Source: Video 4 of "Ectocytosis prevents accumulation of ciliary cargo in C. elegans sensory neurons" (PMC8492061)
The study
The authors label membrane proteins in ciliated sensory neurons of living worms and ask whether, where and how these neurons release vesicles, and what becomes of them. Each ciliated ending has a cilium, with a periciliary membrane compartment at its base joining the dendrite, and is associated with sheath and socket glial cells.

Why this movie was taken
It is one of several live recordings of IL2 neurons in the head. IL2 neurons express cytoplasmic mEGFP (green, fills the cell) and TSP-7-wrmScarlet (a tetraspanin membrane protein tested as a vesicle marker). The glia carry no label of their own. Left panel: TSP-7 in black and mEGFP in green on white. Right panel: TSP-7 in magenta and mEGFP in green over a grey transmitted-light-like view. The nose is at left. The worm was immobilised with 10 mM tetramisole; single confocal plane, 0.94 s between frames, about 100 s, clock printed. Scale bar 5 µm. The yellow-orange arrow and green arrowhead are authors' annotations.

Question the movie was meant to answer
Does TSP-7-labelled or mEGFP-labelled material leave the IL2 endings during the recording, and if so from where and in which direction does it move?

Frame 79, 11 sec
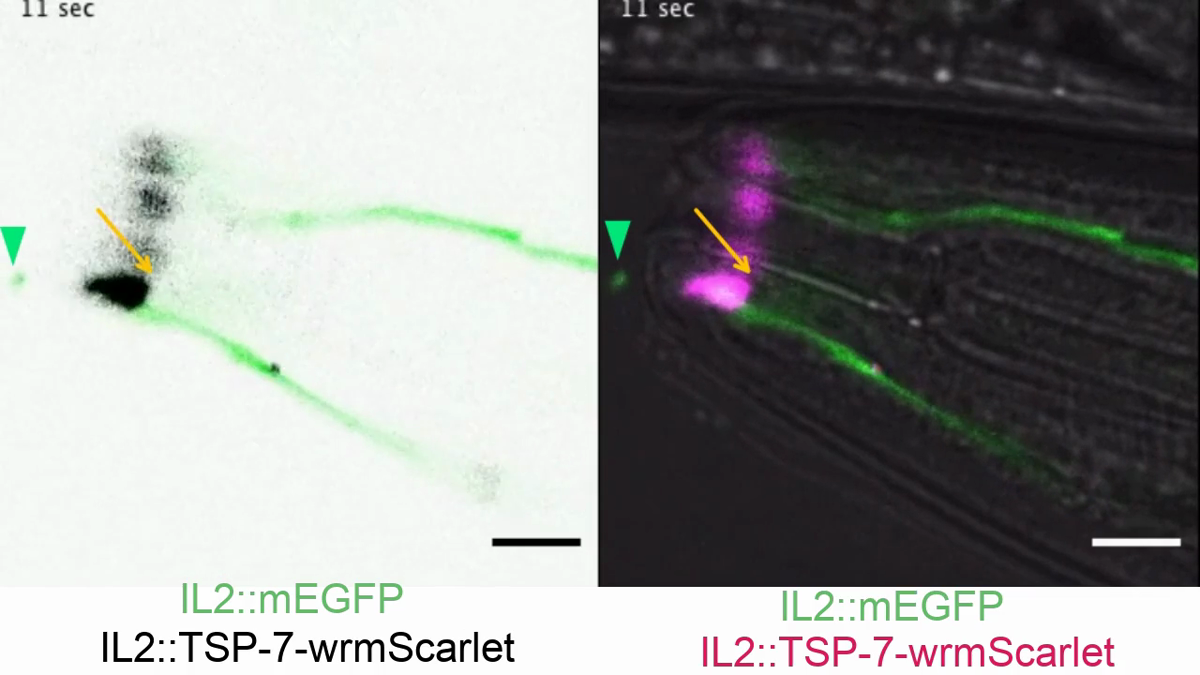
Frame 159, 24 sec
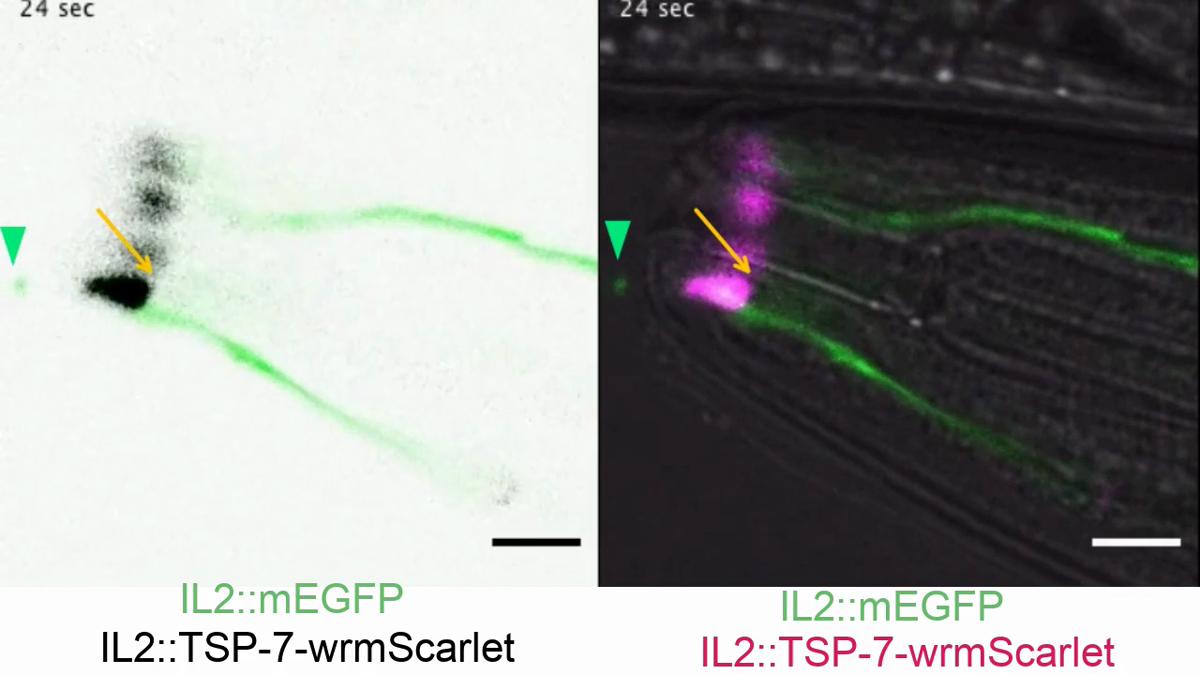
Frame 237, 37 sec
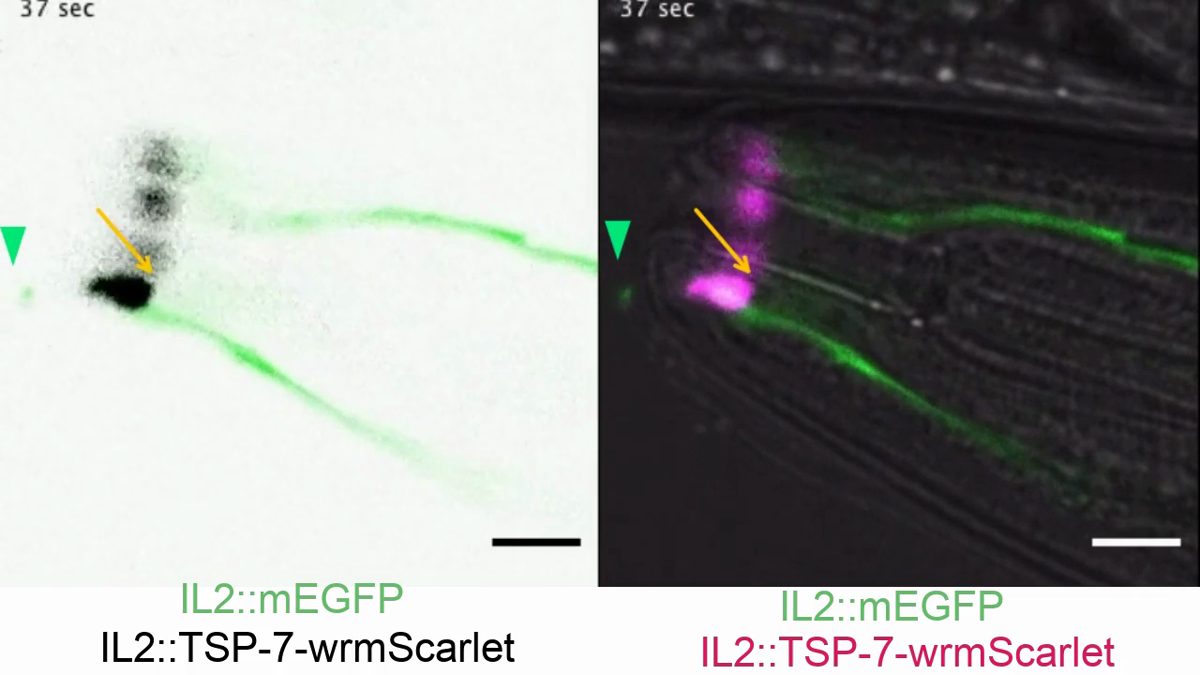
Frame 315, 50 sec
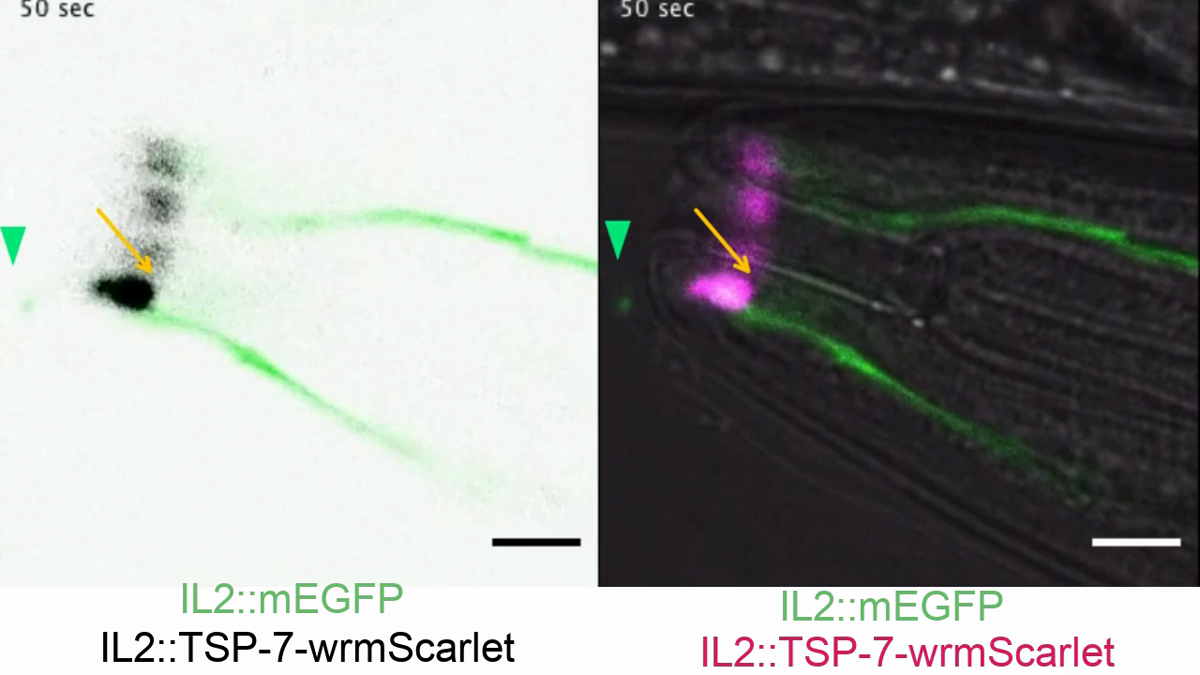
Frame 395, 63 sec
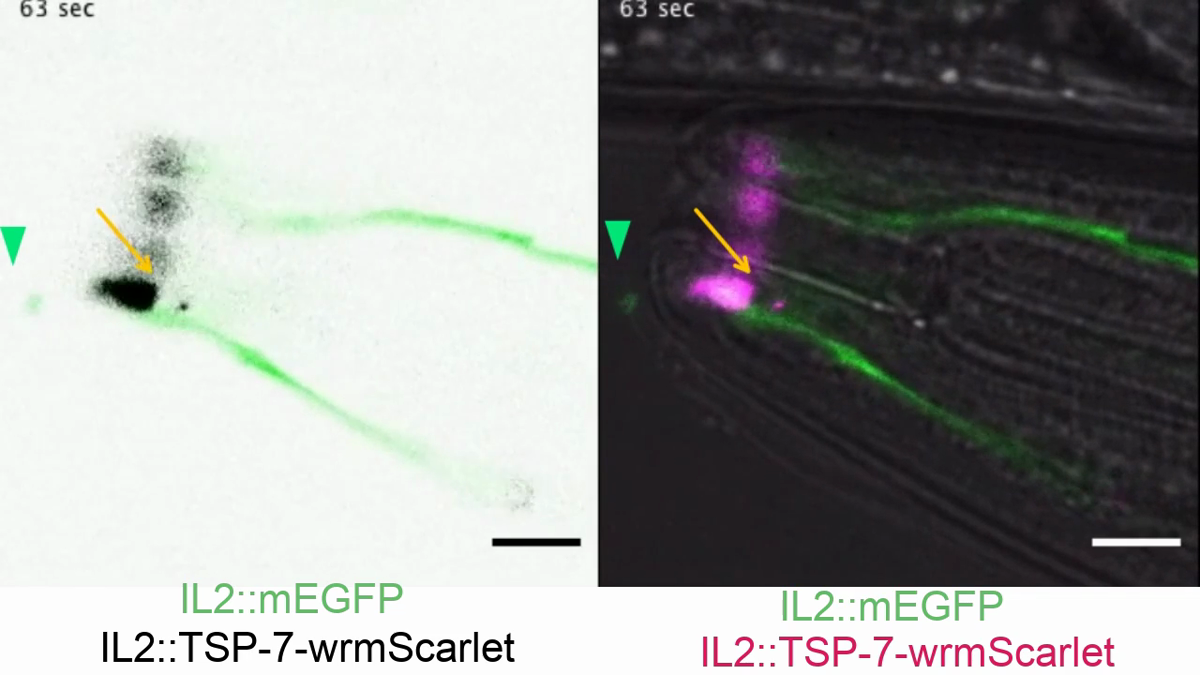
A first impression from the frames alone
TSP-7 carriers travelling in both directions leave the mEGFP-filled dendrite on one reproducible side path, then rejoin it. Frames: two outgoing carriers about 80 s apart (frames 70 and 560) lie at almost the same off-dendrite spot, over 1 µm from the dendrite axis. An incoming carrier (frames 385-403) also lies off the dendrite nearer the ending. At the widest point the outgoing puncta look paler or ragged compared with on the dendrite, so the path may also change depth. Knowledge: sheath and socket glia wrap these endings, and lateral IL2 endings can have branches. Inference: a standing track in wrapping glia, or in a thin mEGFP-poor neuronal process, carries TSP-7 compartments both ways. If glial, vesicles taken up from the neuron would be moved by fast two-way transport instead of simply drifting away.

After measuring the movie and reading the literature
Vesicles use a bypass beside a nerve fibre
In one living worm, three bright membrane packets, two leaving a sensory ending and one heading back to it, ran for several micrometres clearly beside the nerve fibre rather than in it; which cell carried them is not known.

First, what could not be tested: no glial or membrane label and no depth series exist for this movie, so the cell that holds the carriers is unknown.

What is seen is solid but small. In one dendrite of one animal, three of three TSP-7 carriers followed through the stretch behind the dense IL2 ending leave the mEGFP-filled shaft on the side facing the midline. Two move outward and one inward. They reach 1.4-1.5 µm from the axis and lie within about 0.25 µm of it further back (pictures). The shaft is about 1.1 µm wide, and green at the bypass is about a tenth of the shaft's peak with no ridge. The raw minimum projection shows a separate dotted path. Drift is slow and the axis was refitted for each track.

The claim of one reproducible side path needs narrowing. After subtracting drift, the tracks agree only over about the outer 2 µm; nearer the ending the inward carrier lies about 0.7-0.9 µm medial of the outward ones. Carriers dim at the widest point, but the inward one is bright again while still off the axis, so depth change alone does not explain the offset.

The authors read the outward carriers as ectosomes flowing towards sheath or socket cell bodies, and static images show tetraspanin vesicles in those presumed cells. A glial process beside the dendrite would explain a wide lane that leaves and rejoins and lacks mEGFP. Video 3 shows one standing punctum about 1.7 µm medial of another IL2 dendrite, but a second only 0.3 µm away and no moving path.

Three points weigh against glia. The inward carrier is a single event and opposes simple disposal; the authors' model puts inward traffic in the dendrite. Speeds of 2-3 µm/s far exceed the slow, mostly outward movement in labelled amphid glia, though that sampling is coarse. And fast two-way traffic of a ciliary protein is documented in dendrites, while lateral IL2 neurons can branch into their sheath cell. If a thin IL2 process is the carrier, some puncta labelled as released may never have left the neuron.

I put glia at about 45%, a thin process of the same IL2 at 35%, and a neighbouring IL2 dendrite at 15%. Return of glial vesicles to the ending, the boldest reading, gets 0.3. New beyond the passages and figures read are the measured bypass and the inward carrier. A glial membrane label with fast z-stacks would decide.

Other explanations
(1) A thin, mEGFP-poor process of the same IL2 with ordinary dendritic transport: about 35%. For: fast two-way dendritic transport of a ciliary protein is known (PMC9829181); lateral IL2 can send one or two branches from the PCMC into ILsh (PMC3965213); Figure 2F shows spurs and thin mEGFP strands near the endings, which in a projection may be other IL2 dendrites. Against: no green ridge at the bypass (a thin neurite could hide in the blur); the branch would have to rejoin the shaft; the lane is wide.
(2) A neighbouring, out-of-focus IL2 dendrite crossing this one: about 15%. For: diffuse green medial to the dendrite, dimming at the widest point. Against: all three tracks meet the same ending and the same shaft; B is bright while off the axis; confocal plane at 1 Airy unit.
(3) Free drift in extracellular space: below 5%; fast, directed, both directions.
(4) Drift, compression or channel offset: below 3%; the offset is confined to one stretch in three passes and carriers are on the axis further back.

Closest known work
Nearest: PMC8492061 (source, passages read): same movie, outward vesicles from PCMC towards glia. Left as new: the measured off-dendrite stretch (3 of 3 passes) and one inward carrier.
PMC9829181 (passages read): LOV-1 puncta move both ways in sensory dendrites. Same: two-way transport of a ciliary protein. Differs: inside dendrites, no bypass in the passages read.
PMC3965213 (passages read): each IL1/IL2 pair is wrapped by one ILsh and one ILso; lateral IL2 branches from the PCMC can invade ILsh. Structures only, no transport.
PMC12675366 (passages read): review of EV uptake by AMsh; no two-way glial transport in the passages returned.
PMC8079151 and PMC11217292 (abstracts in search results only, not opened): glia engulf neuronal fragments.

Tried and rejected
Drift or registration error: axis refitted for each track. One fixed line for all carriers: not supported near the ending. Green process along the bypass in averaged quiet frames: broad blur only, could miss a very thin neurite. Same moving path in Video 3: standing puncta only. Fast two-way movement in glia in Video 5: slow, mostly outward, sampling too coarse to exclude fast events. Upper dendrite puncta not measured.

